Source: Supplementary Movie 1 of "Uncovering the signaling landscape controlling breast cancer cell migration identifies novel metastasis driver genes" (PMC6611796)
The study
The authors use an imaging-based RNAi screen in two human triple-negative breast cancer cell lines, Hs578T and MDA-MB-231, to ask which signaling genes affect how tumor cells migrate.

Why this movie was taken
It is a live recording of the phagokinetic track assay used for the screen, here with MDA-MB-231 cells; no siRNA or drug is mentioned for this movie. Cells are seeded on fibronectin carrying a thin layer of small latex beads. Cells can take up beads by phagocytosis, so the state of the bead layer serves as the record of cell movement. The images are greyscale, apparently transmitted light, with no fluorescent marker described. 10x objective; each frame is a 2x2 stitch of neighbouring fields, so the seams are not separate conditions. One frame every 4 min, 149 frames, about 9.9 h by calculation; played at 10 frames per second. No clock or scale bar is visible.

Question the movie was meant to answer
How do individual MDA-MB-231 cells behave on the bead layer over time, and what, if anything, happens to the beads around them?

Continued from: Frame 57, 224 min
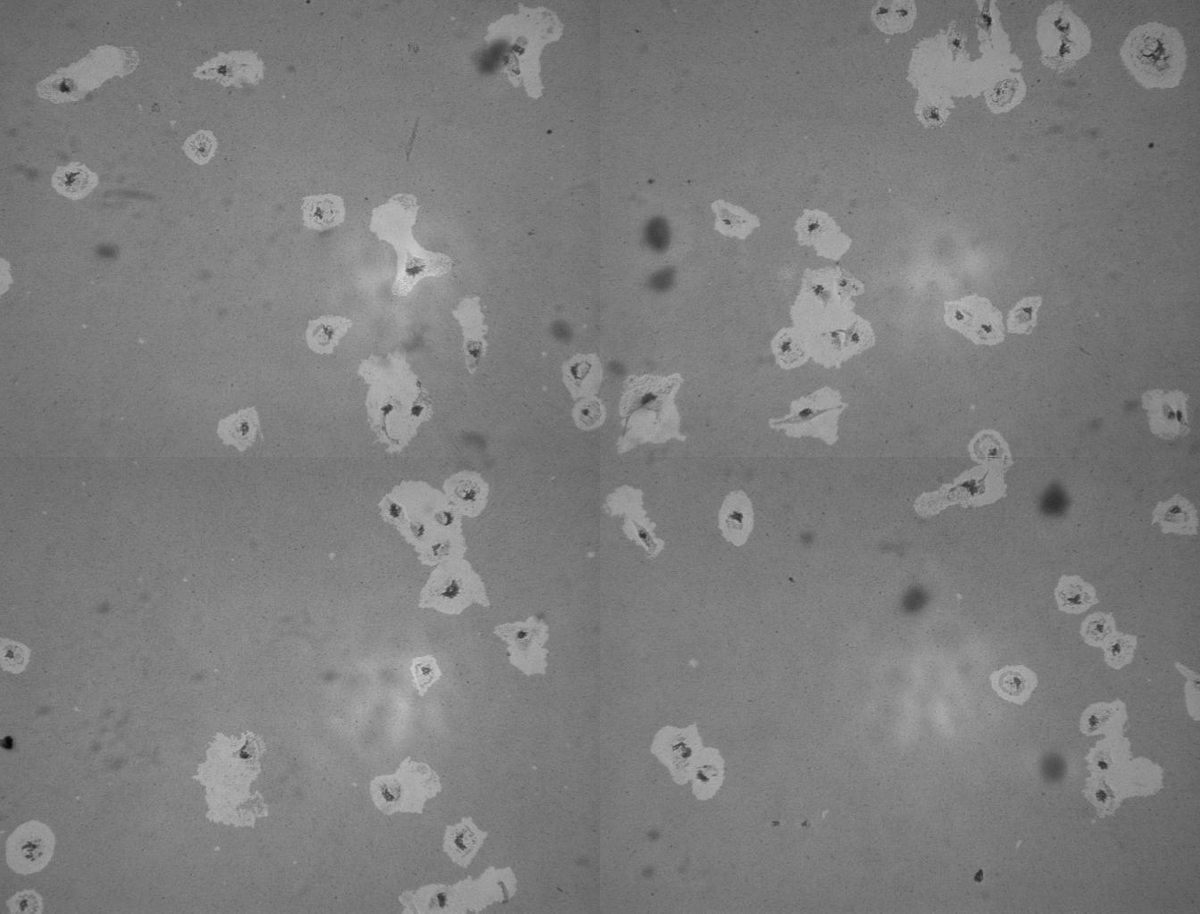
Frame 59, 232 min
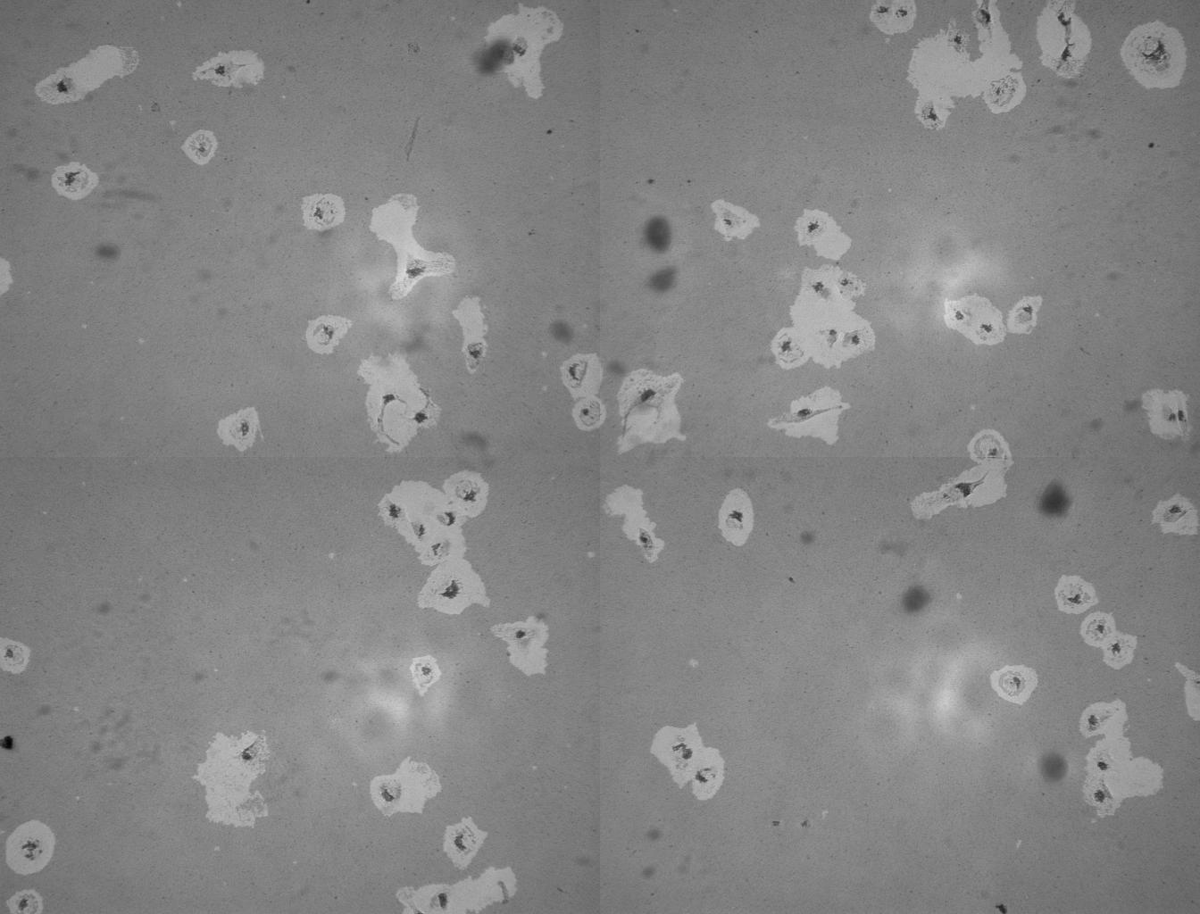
Over these eight minutes, individual cells resolve front from rear, while the bead record grows only at leading edges. The elongated cell just below the central seam, right of the midline, edges its beady front down and left. Its dark body becomes compact and wedge-shaped, trailing a thin process over the smooth area behind it. This fits actomyosin pulling the rear inward while a remaining adhesion holds the tail, although detachment is not visible.

The cell left of centre broadens and slightly extends its rightward prong while its body stays put. That front may be gaining the advantage, but the downward-left prong persists, so the competition is unsettled.

The central-left daughters' bodies separate again, one moving up and the other down toward the right margin, mostly within bare substrate. Near the top right, the newer pair of daughters crawl in opposite directions and a narrow strand now stretches between them along the axis of separation. About 36 minutes after cleavage, this is probably the intercellular bridge drawn out as each daughter pulls, although a pair of trailing processes would look similar. Most isolated round cells remain stationary, with no clearing refilled.

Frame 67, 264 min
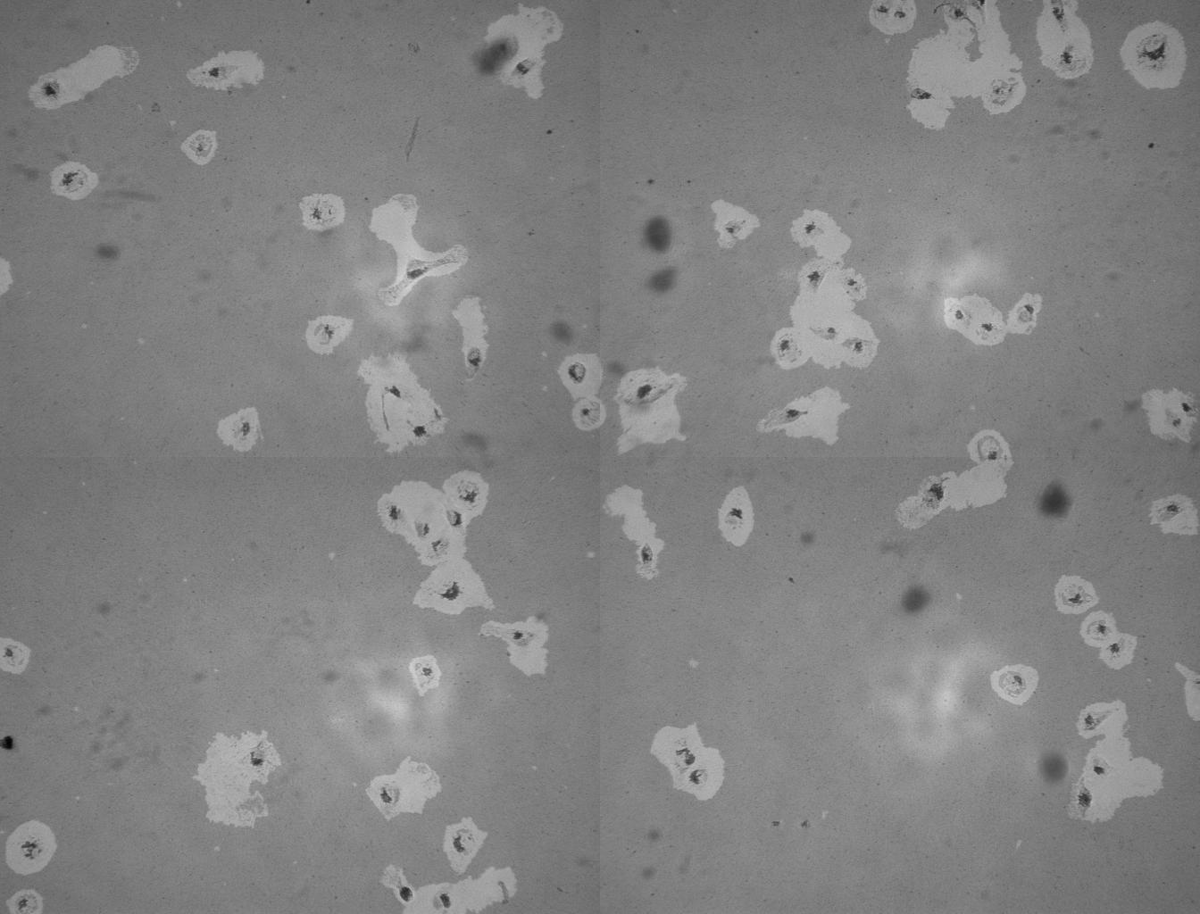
Several cells now complete the rear half of the crawling cycle. In the elongated cell just below the central seam, right of the midline, the thin tail shortens from about 236 min and is essentially gone by 252 min. The dark body follows the beady front down and left, leaving smooth, bare substrate behind. Another cell just above the seam, between this one and the crescent-fronted cell, likewise draws in its trailing strand as its narrow front advances left. This supports the earlier inference of rear contraction: actomyosin tension probably overcame the last tail adhesions, though adhesions are not visible here.

The cell left of centre lengthens both prongs while its body stays between them, so the rightward front was not winning. New fronts enter intact lawn from the lowest cell of the lower right trio and from a cell left of the midline in the lower half. At the lower edge a second dark body enters behind a fan-like extension: the fan reaches in from the border first and the body follows by about 244 min, so this cell has crawled into view rather than arisen by division. Most isolated round cells still stay put.

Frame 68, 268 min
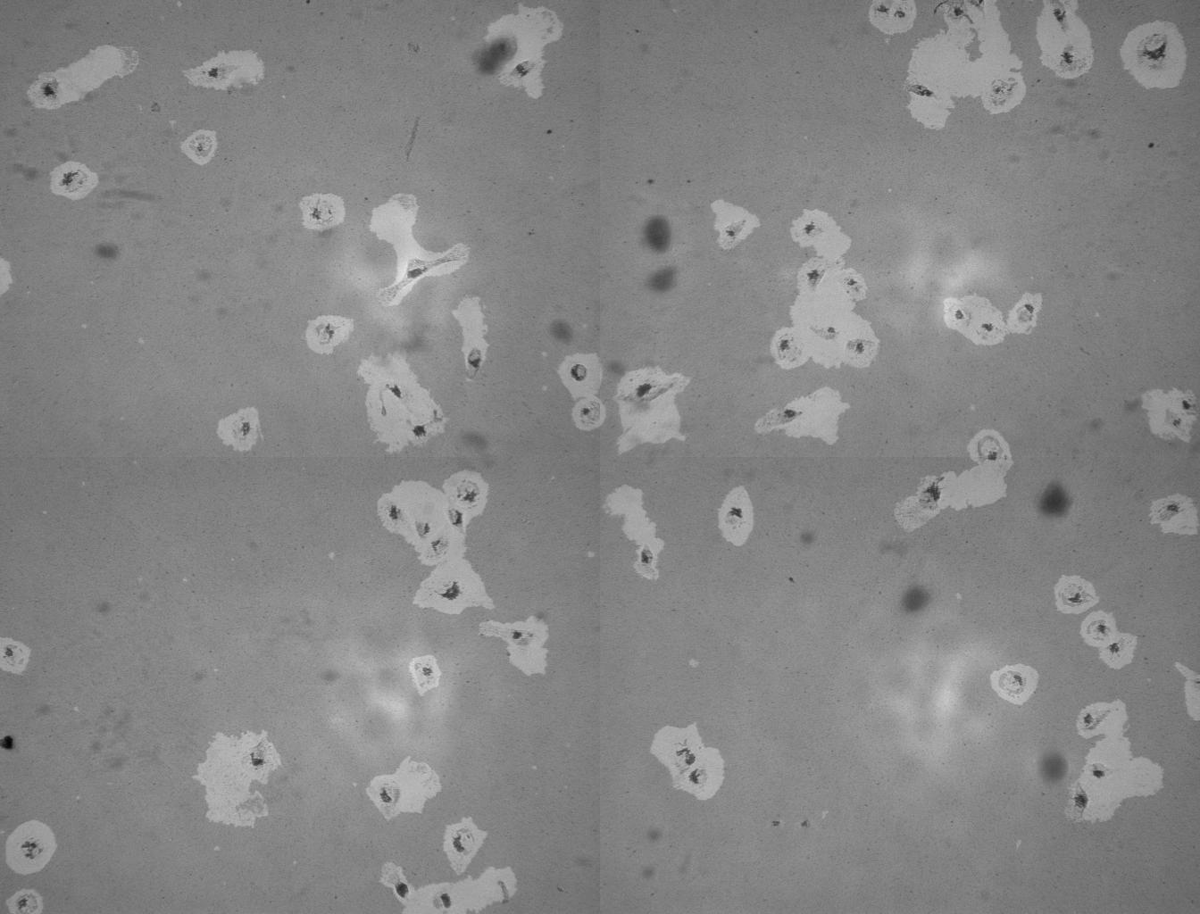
The upper daughter of the earlier division is pulling in a trailing process. At 264 min a thin dark strand ran from beside its body down through the bare interior of the mother's clearing. Four minutes later the strand's free end lies about halfway back and has swollen into a small bulb, while the body itself has hardly moved. A taut tail whose last adhesion has let go would shorten this quickly, as elastic recoil and actomyosin contraction pile membrane and cytoplasm into its tip; the release itself is not visible. Because the whole retraction happens over fibronectin already stripped of beads, the clearing's outline does not change and the bead record misses it.

Fronts elsewhere inch into intact lawn: the narrow-fronted cell above the central seam, the beady front below it and the lower trio cell each gain only a sliver. The two-pronged cell and most isolated round cells show no clear change.

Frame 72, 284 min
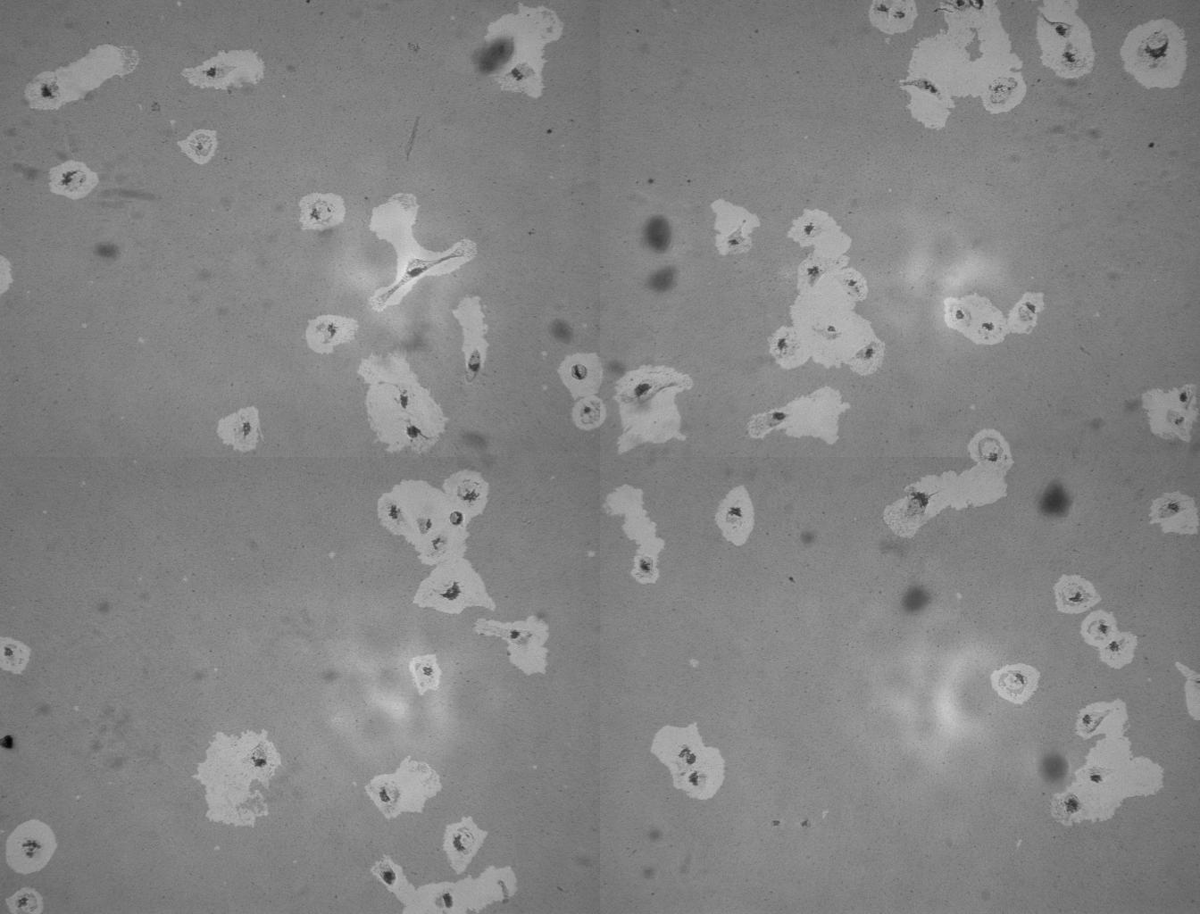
Forward crawling now runs as repeated small steps, with the front clearing beads first and the body following. At the lower edge, the newly arrived dark body moves up and outward into its fan-like extension, widening the clearing there; the fan was therefore a leading lamella. The beady front below the central seam, the narrow-fronted cell above it and the lowest trio cell each gain a little more lawn, with their bodies advancing the same way. Probably new adhesions at the front give actomyosin something to pull the nucleus toward.

The two-pronged cell stays stalled: both tips lengthen in opposite directions while its body holds still, so it records protrusion without net travel.

The upper daughter finishes withdrawing its strand, which is only a short curl beside the body by 276 min. Only then does the body move downward, without passing through the place where the bulb lay. That order supports a recoiling tail rather than a leading process. In the large clearing left of the midline just below the seam, one cell draws in and is a dark-rimmed sphere by 284 min, which may be the start of another mitosis. Most isolated round cells remain in place.

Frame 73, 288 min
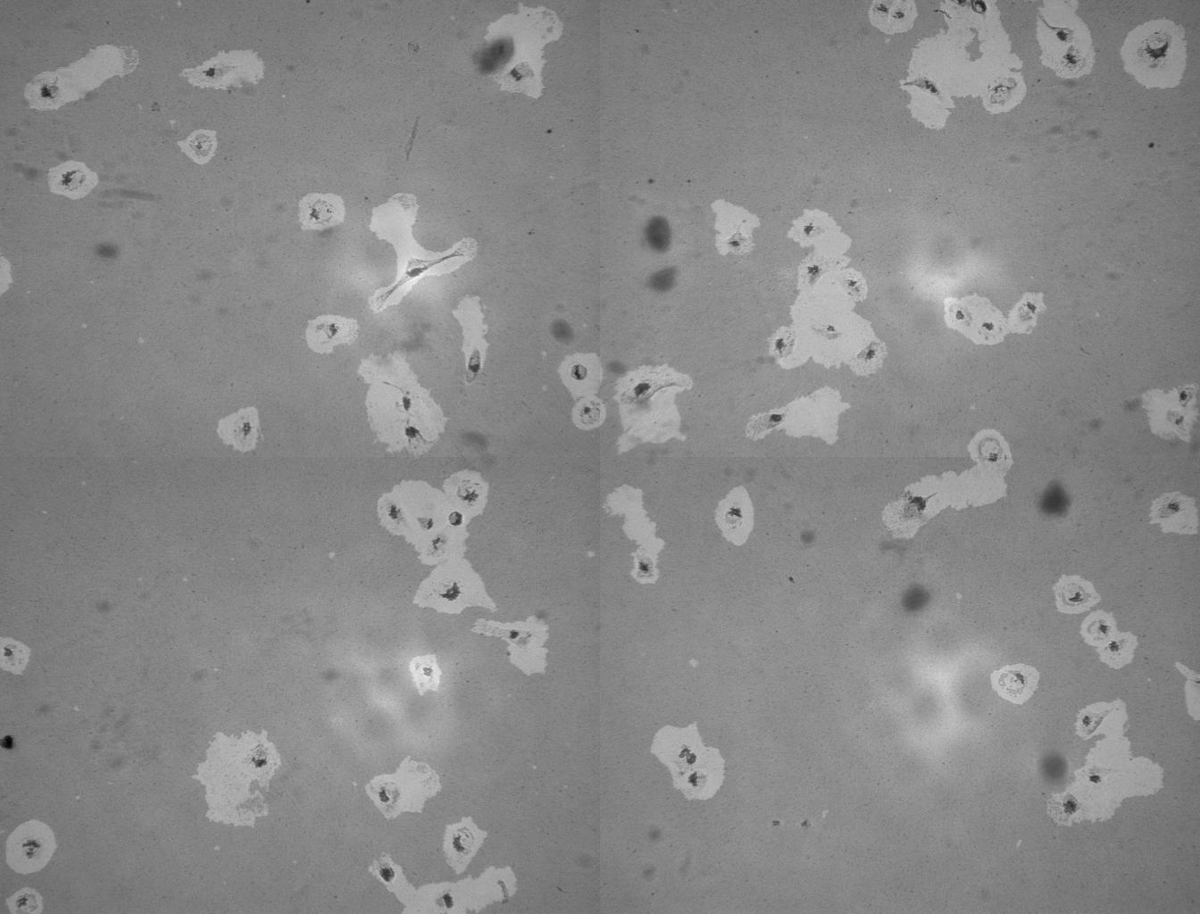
Little changes in these four minutes, and what does change is one more small forward step in cells that are already polarised. The narrow-fronted cell above the central seam pushes its tip a sliver further into the lawn, and its dark body shifts the same way by about as much, so front and rear are moving nearly in step. Below the seam, the beady-fronted cell's body edges down and left while the free end of a thin tail behind it stays put. The tail is therefore being stretched, probably because an adhesion at its tip still resists actomyosin pull. This cell lost its earlier tail by 252 min, so its rear seems to hold and release in cycles. The lowest trio cell also gains a little lawn.

The broad, crescent-fronted cell just right of the midline holds its position, as do the two-pronged cell and most round cells, so polarity alone does not guarantee travel at every moment.

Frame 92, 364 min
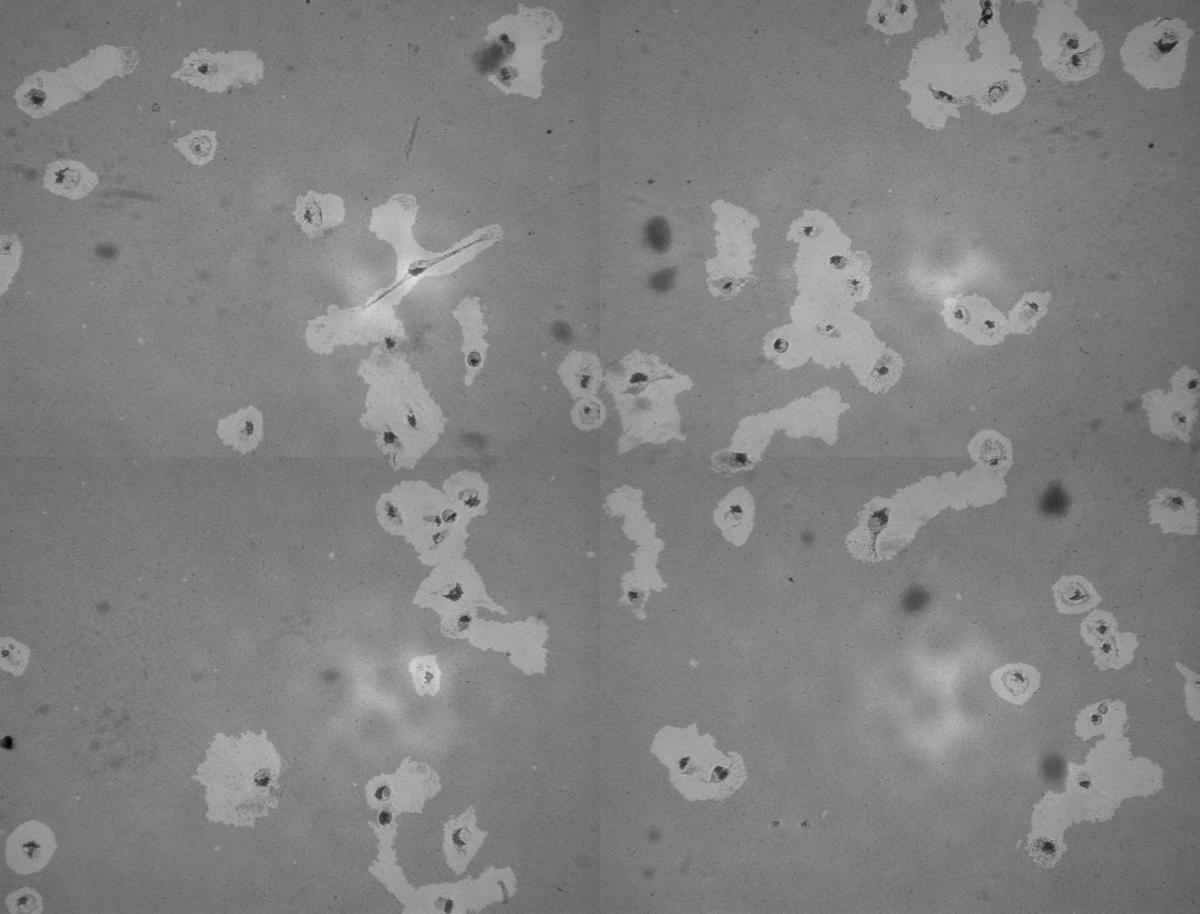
Sustained polarity now carries several cells well beyond their old fronts, separate bead records begin to fuse, and more cells enter mitosis. The narrow-fronted cell above the central seam moves down and left to the seam, leaving a long bent track. The beady-fronted cell below the seam, the lowest trio cell and the cell near the top right of the midline also lengthen theirs.

A formerly isolated round cell beneath the two-pronged cell starts crawling by about 300–312 min. It cuts rightward between that cell's lower prong and the daughters' clearing, joining all three. So the round, stationary state is reversible. Two other crawlers, one left of the midline and one at the lower edge, reach their neighbours' clearings by 364 min; whether contact will halt or redirect them is not yet visible.

The top cell of the lower right trio rounds up by 308 min and cleaves at 352 min; one daughter keeps most of the dark material and the other is pale, so a bead load, if that is what it is, was shared unequally. Three more cells are single spheres: the small cell above the seam, left of the midline, from about 312 min, one on the left flank of the large cluster from about 328 min, and the one left of the midline rounded since 284 min. The two-pronged cell only stretches thinner, probably because opposed adhesions balance.

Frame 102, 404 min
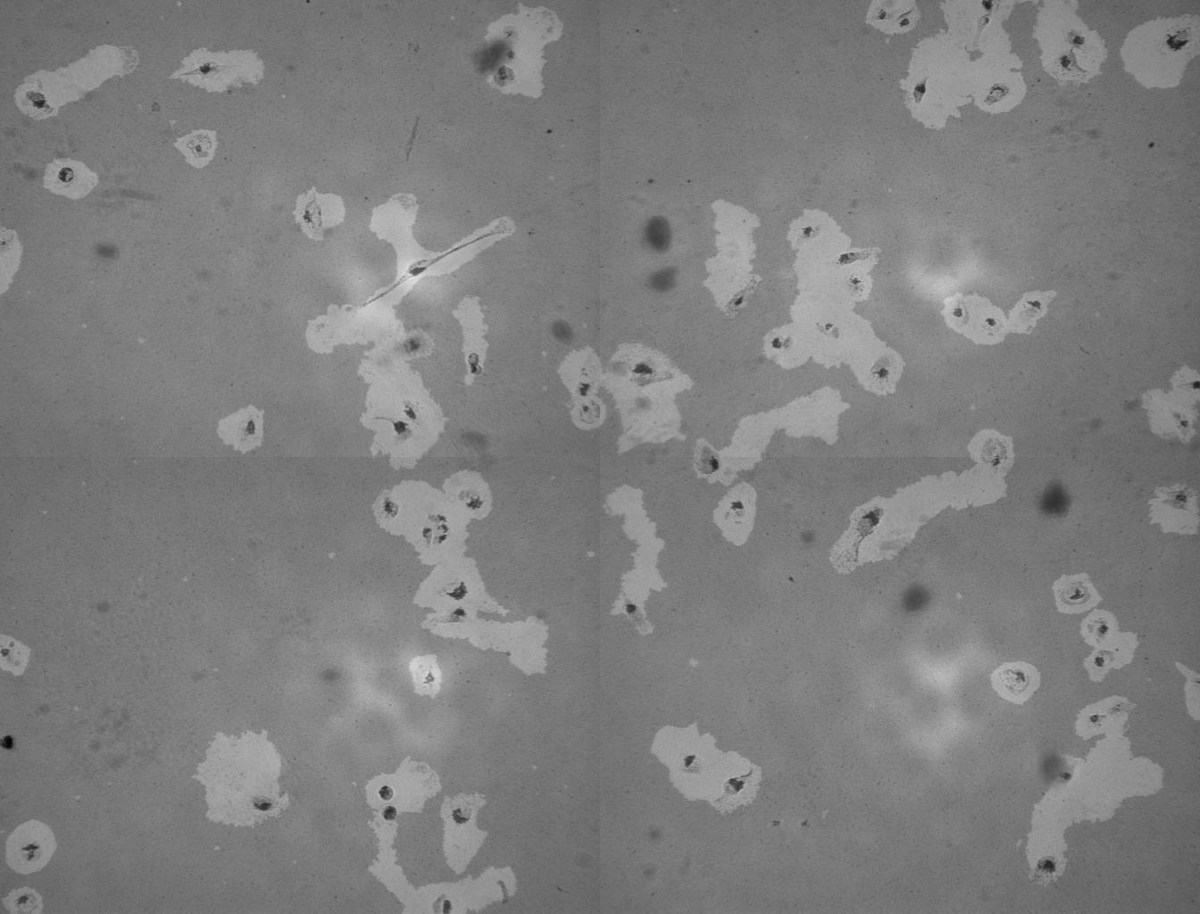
Several rounded cells now complete division, while crawlers that reach a neighbour's clearing respond in more than one way. The sphere left of the midline below the seam splits at about 372 min, the one on the left flank of the large cluster at 392 min, and the small one above the seam at 396–400 min. Their rounded phases lasted about 60 to 90 minutes, longer than the 30 to 40 minutes of the first divisions. In the last two, one daughter again holds most of the dark material.

The cell left of the midline that had reached its neighbour's clearing barely advances its body, but from about 384 min it flattens and sends a pointed front leftward beneath that neighbour. Contact inhibition could explain the turn, as could weaker guidance at a bead-free border. The lower-edge crawler instead stops and rounds into a sphere by about 396 min, just after the resident it met did the same.

Steering also happens in open lawn: the narrow-fronted cell at the central seam first narrows its front, then by 404 min broadens it and angles upward. The beady-fronted cell and the lowest trio cell keep their courses.

The top-right corner cell, long nearly stationary, moves outward and extends its clearing. An isolated cell on the upper left becomes a sphere at 404 min.

